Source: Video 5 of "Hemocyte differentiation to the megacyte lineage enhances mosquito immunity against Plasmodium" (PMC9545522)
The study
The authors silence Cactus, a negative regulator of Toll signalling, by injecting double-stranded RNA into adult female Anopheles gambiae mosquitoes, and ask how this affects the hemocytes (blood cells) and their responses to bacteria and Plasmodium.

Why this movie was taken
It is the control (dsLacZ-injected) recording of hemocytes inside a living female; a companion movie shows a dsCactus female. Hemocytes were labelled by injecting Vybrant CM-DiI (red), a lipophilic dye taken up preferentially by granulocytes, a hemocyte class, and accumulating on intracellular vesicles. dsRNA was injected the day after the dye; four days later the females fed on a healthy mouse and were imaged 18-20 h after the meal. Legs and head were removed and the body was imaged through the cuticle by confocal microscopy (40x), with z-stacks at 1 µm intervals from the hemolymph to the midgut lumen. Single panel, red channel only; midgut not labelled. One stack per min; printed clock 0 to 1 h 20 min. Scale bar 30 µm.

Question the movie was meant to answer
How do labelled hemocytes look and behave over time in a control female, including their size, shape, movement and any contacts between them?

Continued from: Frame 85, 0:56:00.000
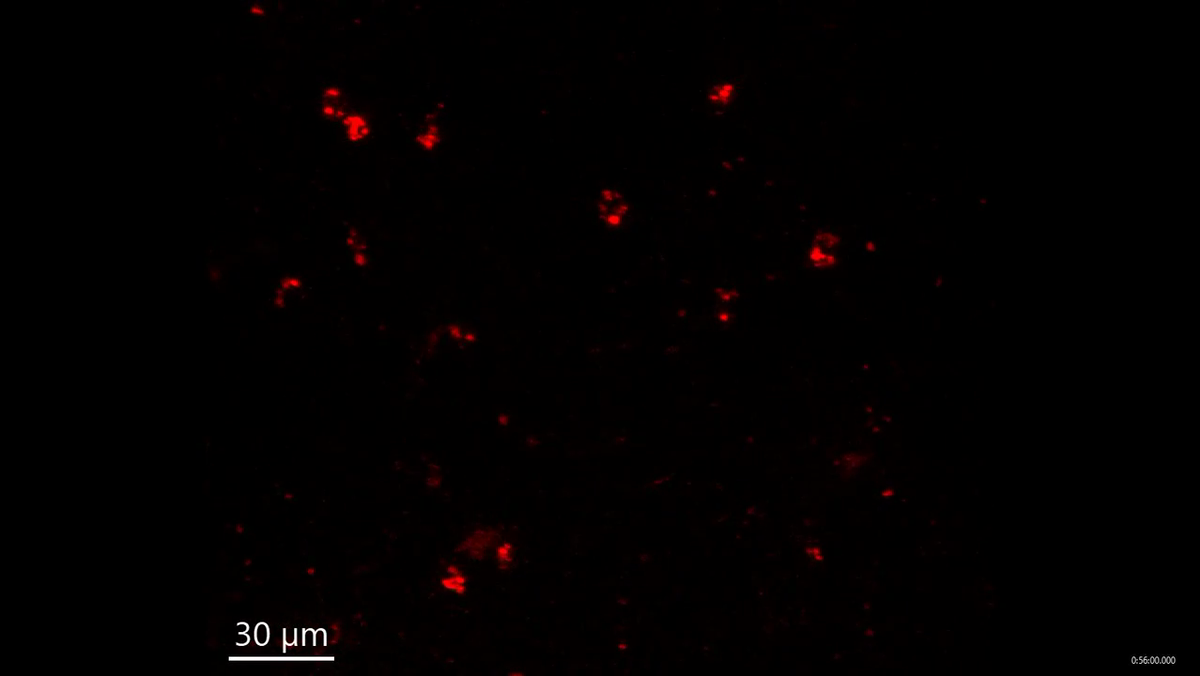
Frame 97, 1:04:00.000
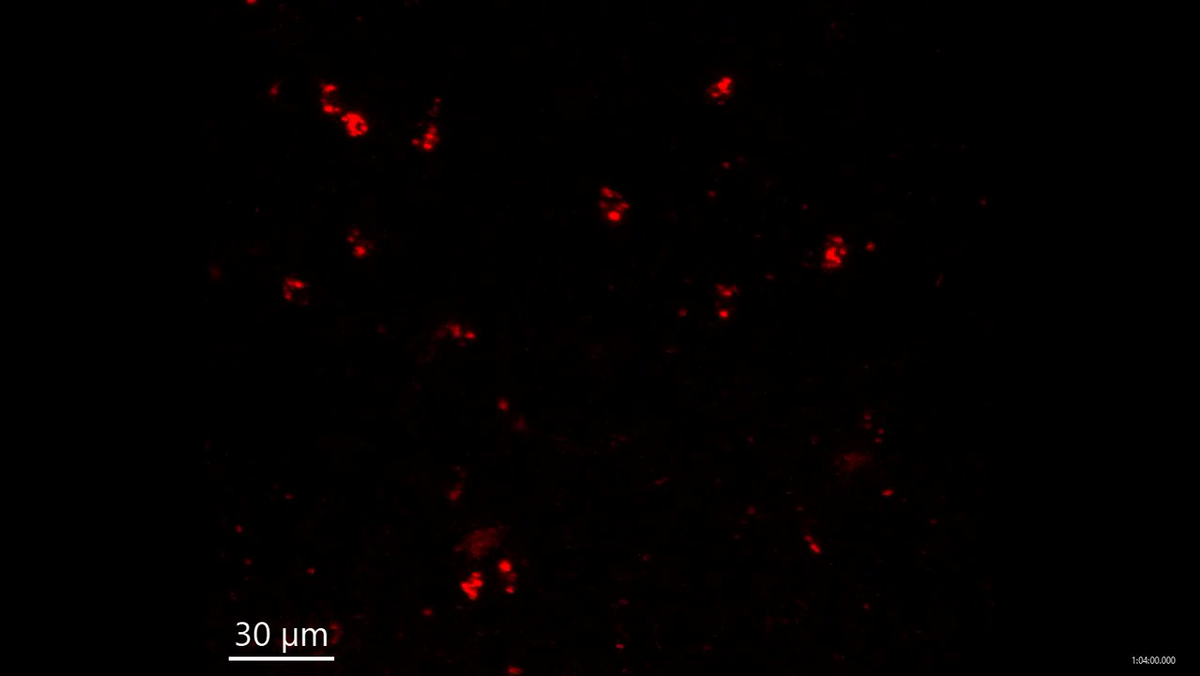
The two granulocytes at the diffuse patch now crawl toward each other beside it. The small cell slides about 4 µm off the border, its vesicles separating into one bright group and a second about 6 µm away, so it is probably stretching. The opposite granulocyte advances about 5 µm, and their centres close from 16 to 10 µm. A dark gap of about 4 µm remains between their vesicles; contact through unlabelled processes is possible, but not shown. Beyond the patch, a weakly labelled cell comes about 8 µm nearer, gathering into a short streak. A shared cue is possible, but so are chance crossings, since the patch itself is unchanged.

The largest granulocyte moves another 3–4 µm toward the fixed lone punctum as its open vesicle ring closes again, continuing the open-compact cycle. The remaining far punctum of the string, which earlier moved away from the middle pair, now moves back toward it by about 4 µm, as if running both ways along the same path. A curved granulocyte rounds up as its trailing vesicles draw in. The upper-field pair stays adjacent and nearly still, which suggests a stable association without showing adhesion. No larger aggregate forms.

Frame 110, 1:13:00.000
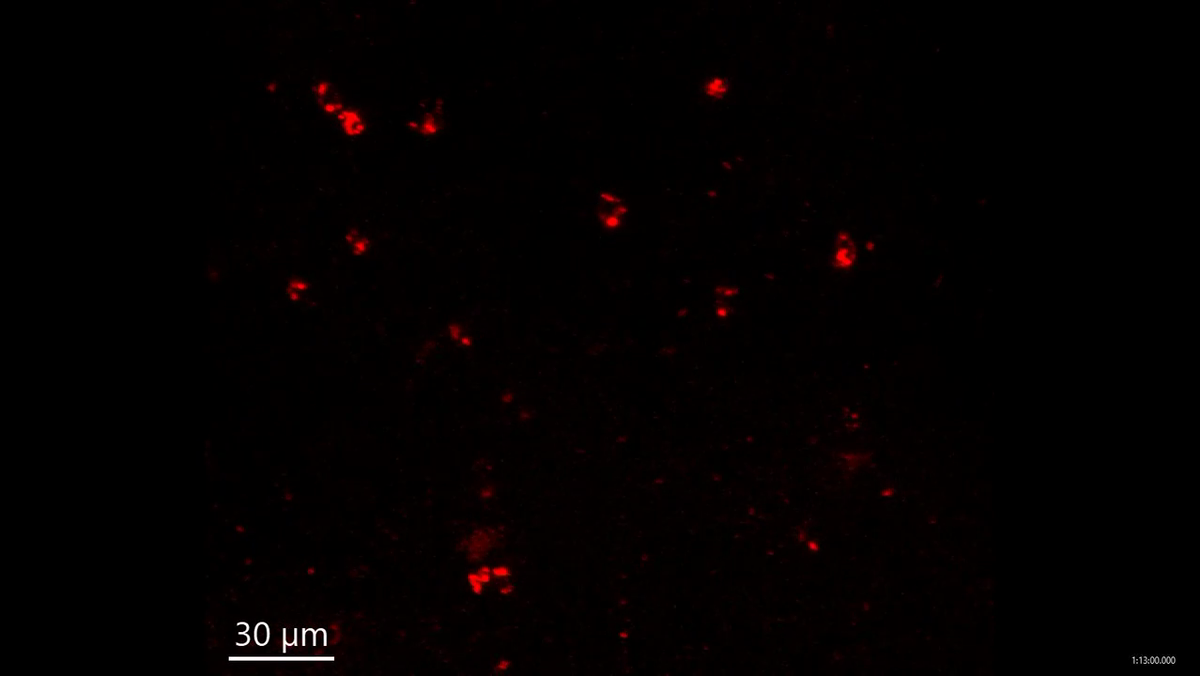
The two granulocytes beside the diffuse patch converge until their vesicle groups almost meet. The gap between the groups shrinks from about 4 µm to under 1 µm and their centres close from 10 to about 7 µm, most clearly after 1:08. The small cell keeps a second vesicle group about 6 µm away, so it remains stretched while its brighter group spreads toward its neighbour. Membrane contact is now likely, though the membrane is unlabelled and the cells could lie at different depths. The clusters remain distinct, with no sign of fusion.

The weakly labelled cell beyond the patch crawls about 9 µm at a steady 1 µm per minute, but alongside the patch at some 14 µm rather than toward it, which weakens the idea of a shared attractant.

The largest granulocyte advances 3 µm and narrows along its path, its leading edge now about 3 µm from the still-fixed lone punctum. The dim former thin cell travels another 6–7 µm and tightens. Near the stable upper-field pair, a third granulocyte pulls its main vesicles about 4 µm toward its faint front puncta, probably by contracting. No larger aggregate forms.

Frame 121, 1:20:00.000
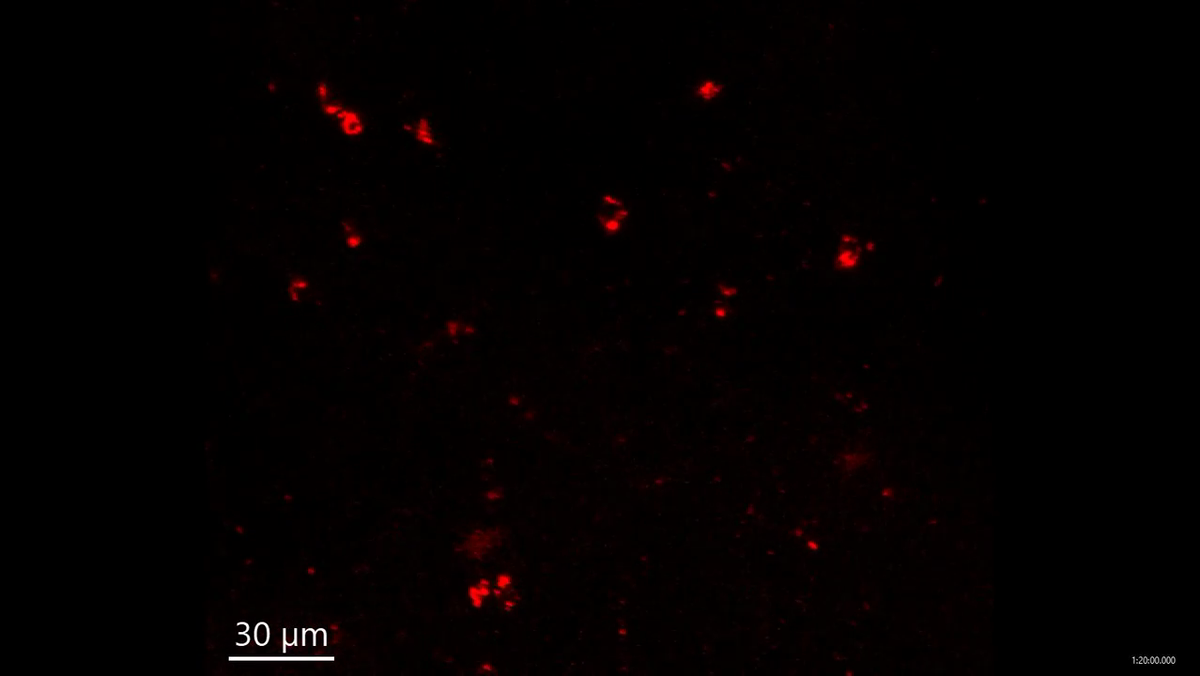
The two granulocytes beside the diffuse patch now move as a pair. Their vesicle groups touch for a minute or two just after 1:13, and both cells then shift about 3–4 µm away from the stationary patch, staying about 7–8 µm apart. Their shared step strengthens the case for contact, but a gap of about 1 µm reopens between their vesicle groups, so adhesion is unproven and they have not fused. Their departure fits temporary sampling of the patch better than recruitment to it.

The weakly labelled cell on the patch's other side slows to about 2 µm in 7 min. The largest granulocyte gains only 1 µm, but its vesicles spread to within about 2 µm of the fixed punctum; uptake is not seen. The dim former thin cell moves about 4 µm and loosens again. In the stable upper-field pair, the elongated member thins beside its still neighbour, while the third granulocyte gathers its vesicles into a wedge.

Over 80 minutes, these control granulocytes mostly crawl slowly or stay anchored, remodel repeatedly and make a few close pairings, without forming a larger aggregate.

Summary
Granulocytes are phagocytes that patrol the mosquito's body cavity and attach to its tissues. In this blood-fed control female they were mostly attached and acted singly, either anchored or crawling at about 0.5–1 µm per minute. Their DiI-labelled vesicles rearranged constantly. Not all early motion was crawling: upper-field granulocytes more than 100 µm apart shifted in near lockstep until about 0:07 and some then drifted back together, while lone puncta stayed fixed, so a tissue layer probably carried them. Once that settled, cells diverging beside still neighbours (0:22–0:39) showed that many crawled by themselves. One cell extended, moved its vesicles forward and drew in its rear (0:05–0:19), and a thin cell reversed direction near 0:22 and again after 0:35. The largest granulocyte travelled nearly 30 µm net as its vesicles cycled between open rings and compact clusters.

Contacts were few. Two upper-field cells became neighbours by 0:47 and stayed so to the end. Two others skirted a stationary diffuse patch, met or nearly met at 1:13–1:15 and left together by 1:20. Probably this is surface sampling driven by cycles of protrusion, adhesion and contraction, but none of that machinery was labelled.

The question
The movie answers partly. Control granulocytes appear as small vesicle clusters, commonly 8–10 µm across, that switch between rounded, stretched and compact forms (0:00, 0:16, 0:39). Many crawl slowly in differing directions, while others stay anchored for 80 minutes. They remain mostly single: the clearest close associations are the upper-field pair (0:56, 1:20) and the pair beside the patch (1:20), and no larger aggregate forms.

True cell size and outline are uncertain because DiI marks vesicles, not the whole membrane. In this study's recording of one membrane-labelled regular granulocyte, the membrane reaches roughly 1.5–3 µm beyond the vesicles, so vesicle gaps of 1–2 µm fit touching cells. Contact is still inferred, and depth overlap is possible. One control female cannot show what Cactus silencing changes; that needs the companion movie and replicate animals.

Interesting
1. Two granulocytes travel along the border of a diffuse patch, then depart as a pair (0:39–1:20). The patch could be tissue or a deeper labelled cell that guides or retains them. Confidence is low with two cells. Test: label midgut, fat body and membranes, then compare paths with randomised tracks.

2. Vesicles cycle between open ring and compact cluster while the largest granulocyte advances (0:22–1:20). Vesicle position may follow polarity and contraction steps. The cycling is clear, its link to movement only moderately so, and rotation remains an alternative. Test: image nucleus, actin and vesicles in 3D at shorter intervals, then inhibit myosin.

3. Sessile and migratory granulocytes coexist within tens of micrometres. They may be functional states or subtypes, or differ in local adhesion; part of the early motion was probably carried by tissue and must be subtracted first. The difference is clear over 80 minutes, its cause unknown. Test: label the underlying tissue and track for hours to see whether cells switch state, then stain the same cells for subtype and adhesion markers, with and without blood feeding.

